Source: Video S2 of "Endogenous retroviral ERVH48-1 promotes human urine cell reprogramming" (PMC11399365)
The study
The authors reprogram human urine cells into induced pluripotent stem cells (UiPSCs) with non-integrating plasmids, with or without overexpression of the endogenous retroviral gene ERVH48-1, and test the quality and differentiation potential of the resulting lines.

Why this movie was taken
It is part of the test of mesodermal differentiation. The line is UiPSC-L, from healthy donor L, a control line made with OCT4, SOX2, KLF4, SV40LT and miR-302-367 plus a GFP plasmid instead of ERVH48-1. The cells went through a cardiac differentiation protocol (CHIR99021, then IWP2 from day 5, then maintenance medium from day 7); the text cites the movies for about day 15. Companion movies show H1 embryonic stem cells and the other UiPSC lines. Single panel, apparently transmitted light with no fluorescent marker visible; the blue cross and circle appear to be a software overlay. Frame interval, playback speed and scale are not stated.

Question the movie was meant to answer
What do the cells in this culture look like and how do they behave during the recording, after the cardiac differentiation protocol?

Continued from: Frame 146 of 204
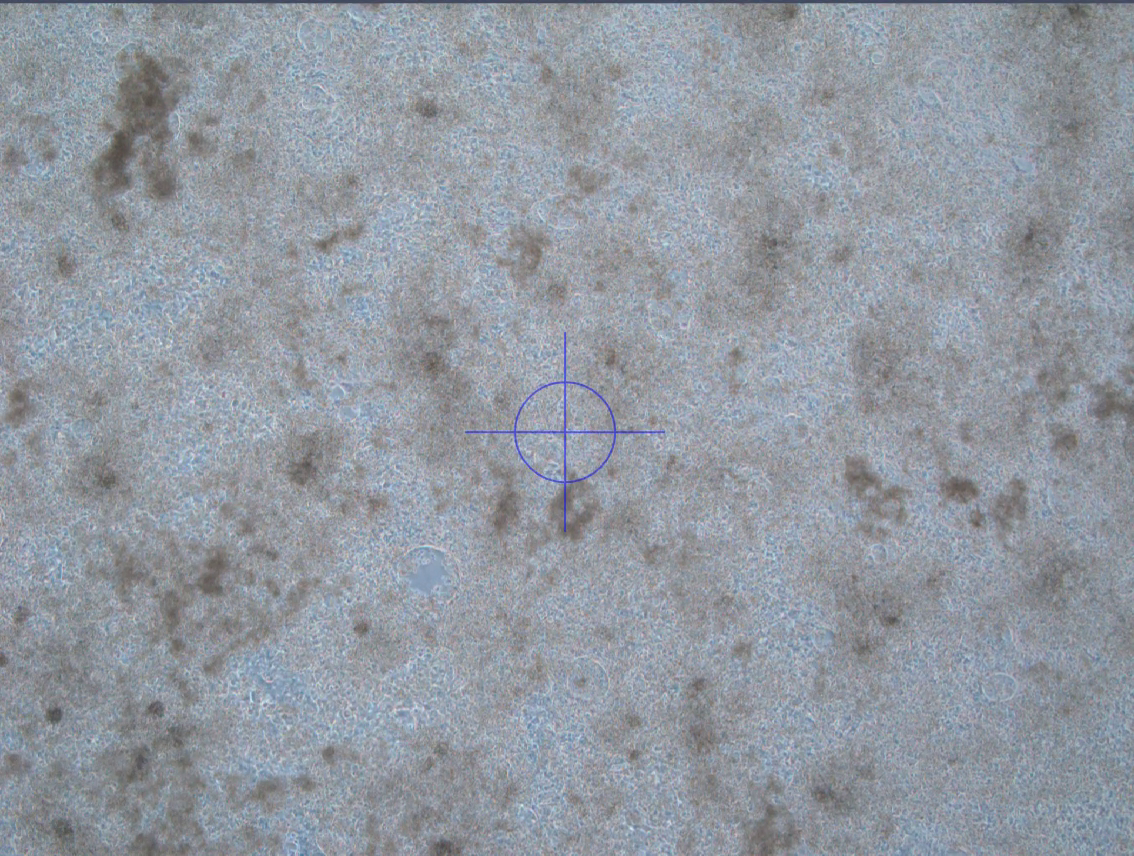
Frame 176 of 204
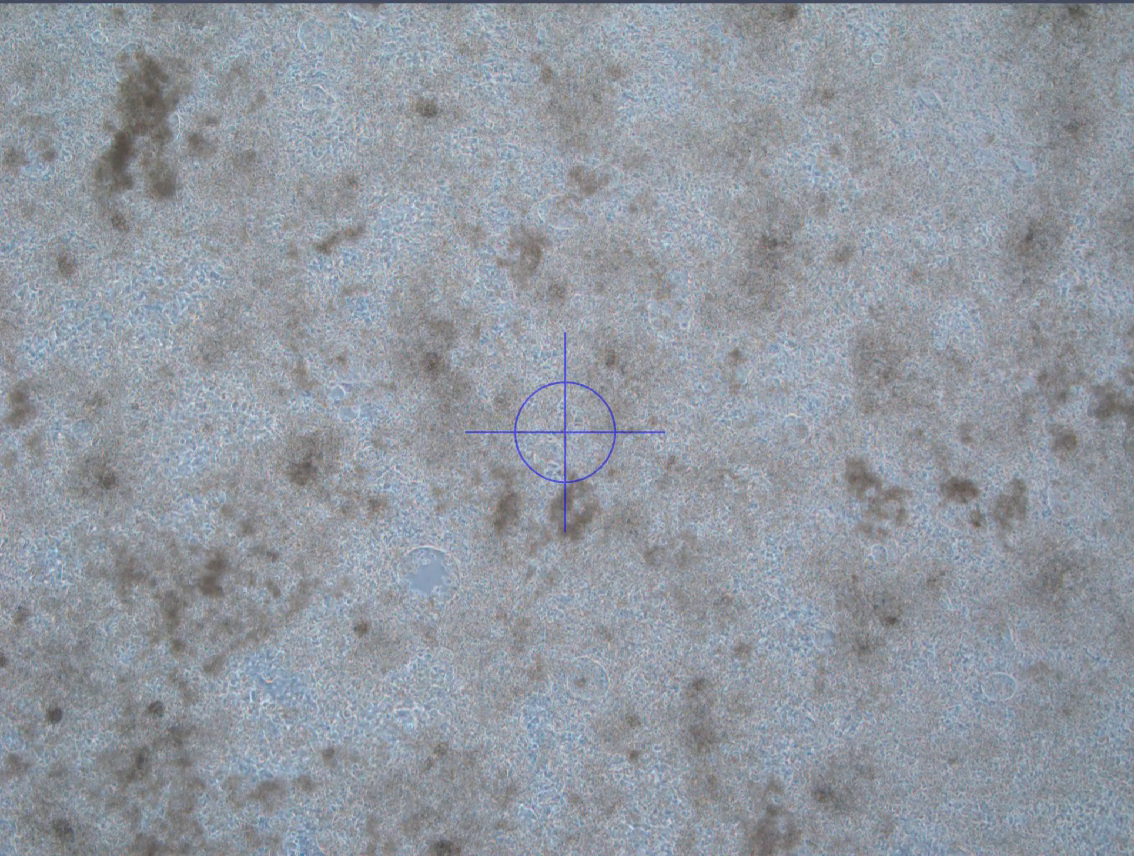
The beat in this frame has nearly finished crossing the field: the aggregate's side is back at rest, while the tissue beyond the large clear space is still displaced. Five beats have come since the last note, at the same rhythm. The compact clumps below the thick patch are carried by different amounts, one about two and a half times as far as the other, so the tissue under them deforms rather than shifting as a block.

Not all dark material is firmly embedded. Since the start, strands of the large elongated aggregate have bent and moved, the rod has become tilted and wavy, and dark material at the edge of the field has crept away from a fixed clump. The layer and the gap beneath show no matching drift. Dead or loosely attached clusters, nudged by repeated beats or carried by the medium, could behave this way. This much slow change suggests the recording may span more real time than its few beats per hundred frames imply, but its interval is unknown.

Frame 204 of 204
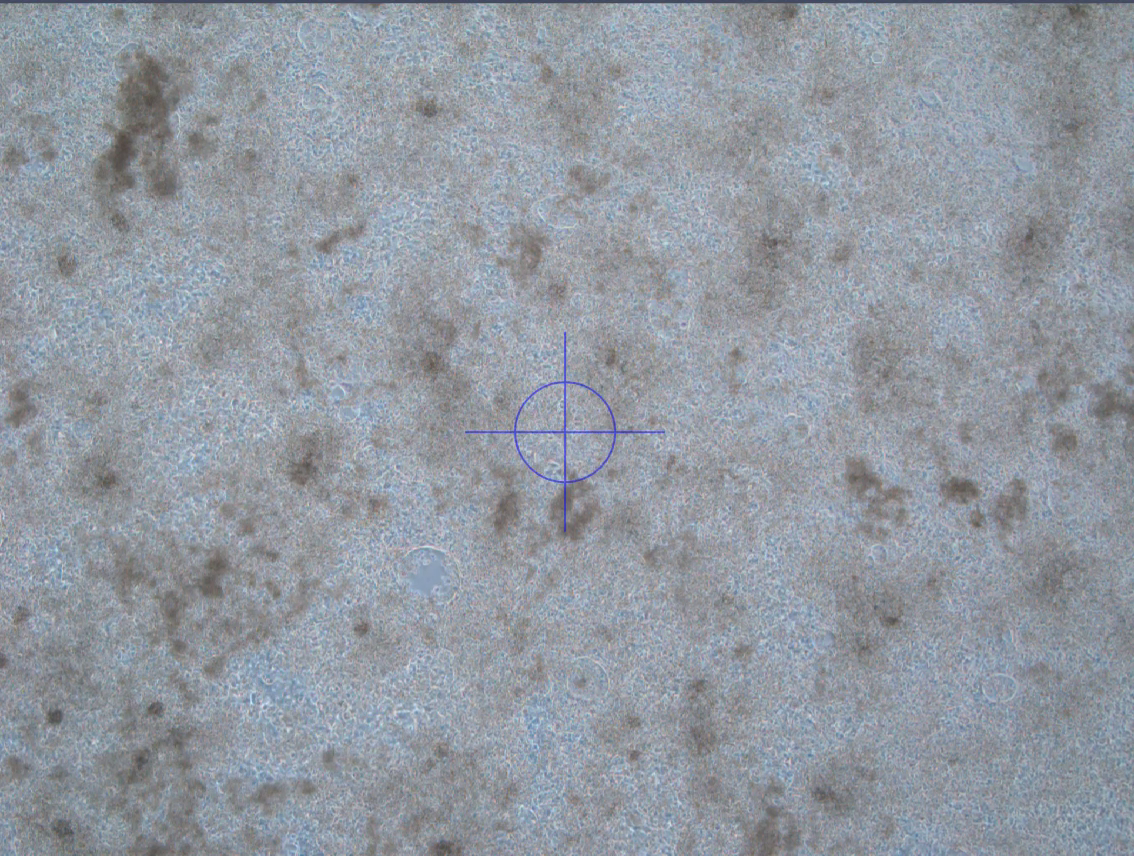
The recording ends during a beat. The aggregate's side and the middle of the field are drawn toward the aggregate, and the tissue beyond the large clear space is only partly engaged. This is the fifth beat since the last note. Across the recording there are about 35, one every 5.8 frames, each small, brief and elastic.

These UiPSC-L cells therefore behave as an adherent sheet with regular, coordinated contractions, probably driven by cardiomyocytes made by the Wnt steps. The movement spreads in a consistent order and the thick patches move most, so the tissue appears electrically or mechanically coupled over the whole field. Smooth muscle-like or other contractile cells are not excluded by movement alone, but such fast, regular twitches with prompt recoil would be unusual for them.

The force, beating rate in real time and share of cardiomyocytes remain unknown. In other hPSC cultures cardiac yield varies between lines and batches, so one field shows that the line can make beating tissue, not how efficiently it does so.

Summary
The UiPSC-L cells formed a dense, multilayered adherent sheet after timed Wnt activation and inhibition, and the sheet beats throughout the recording. About 35 contractions follow one another every 5.8 frames. In each, tissue is drawn toward the side of the field with the large elongated aggregate, by at most about 0.3 to 0.4% of the field's width, and springs back within one or two frames. In frame 5 the pull is on the aggregate's side, in frame 6 it has reached the thick patches by the large clear space, and by frame 7 only the far corner is still displaced. The crossing takes about 2.3 frames, roughly 40% of a cycle.

In cardiomyocytes, calcium release shortens sarcomeres, gap junctions pass the impulse on, and relaxation lets the sheet recoil. The layer and its gaps return to the same resting layout from frame 1 to frame 204. Some dark aggregates above it slowly shift, bend or open into rings.

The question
The movie answers the main part: the cells look like a stable, confluent, uneven layer topped by dense aggregates, and they contract rhythmically. A shaken stage does not explain this, because neighbouring areas at the same level move by amounts differing three- to fourfold, with the same pattern in beat after beat, and the far corner moves later and obliquely. The authors label the movie as beating cardiomyocytes. The motion fits that, though no marker here proves cardiac identity.

The companion H1 and UiPSC-P cultures also beat, with cycles of about 20 and 18 frames. If all files had the same frame interval, UiPSC-L would beat about three times faster. About a third of its frames nearly repeat the one before, and its aggregates change far more than in those movies, so it may instead cover more real time per frame. A rate in beats per minute cannot be given.

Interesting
1. The movement always crosses from the aggregate's side to the far corner. It could be a conduction wave from a pacemaker outside the field. In other iPSC-derived sheets, excitation spread in one direction although shortening began at several sites [PMC7511828]. Confidence is moderate, since sparse sampling and camera readout could distort the delay along one axis. Calcium or voltage imaging at a high frame rate would test it.

2. Two thick patches move about three times as far as the cells between them. They may be rich in cardiomyocytes, or loosely attached tissue towed by others. I am confident of the difference but not its cause. Cardiac troponin T staining matched to a strain map, with blebbistatin to stop myosin, would distinguish these.

3. Some dark aggregates slowly change shape while the layer beneath keeps its place. They may be dead cells or loose clusters nudged by beats or moved by medium. I am confident that they move, but not why. Viability dyes, washing, and tracking with beating blocked would separate these.

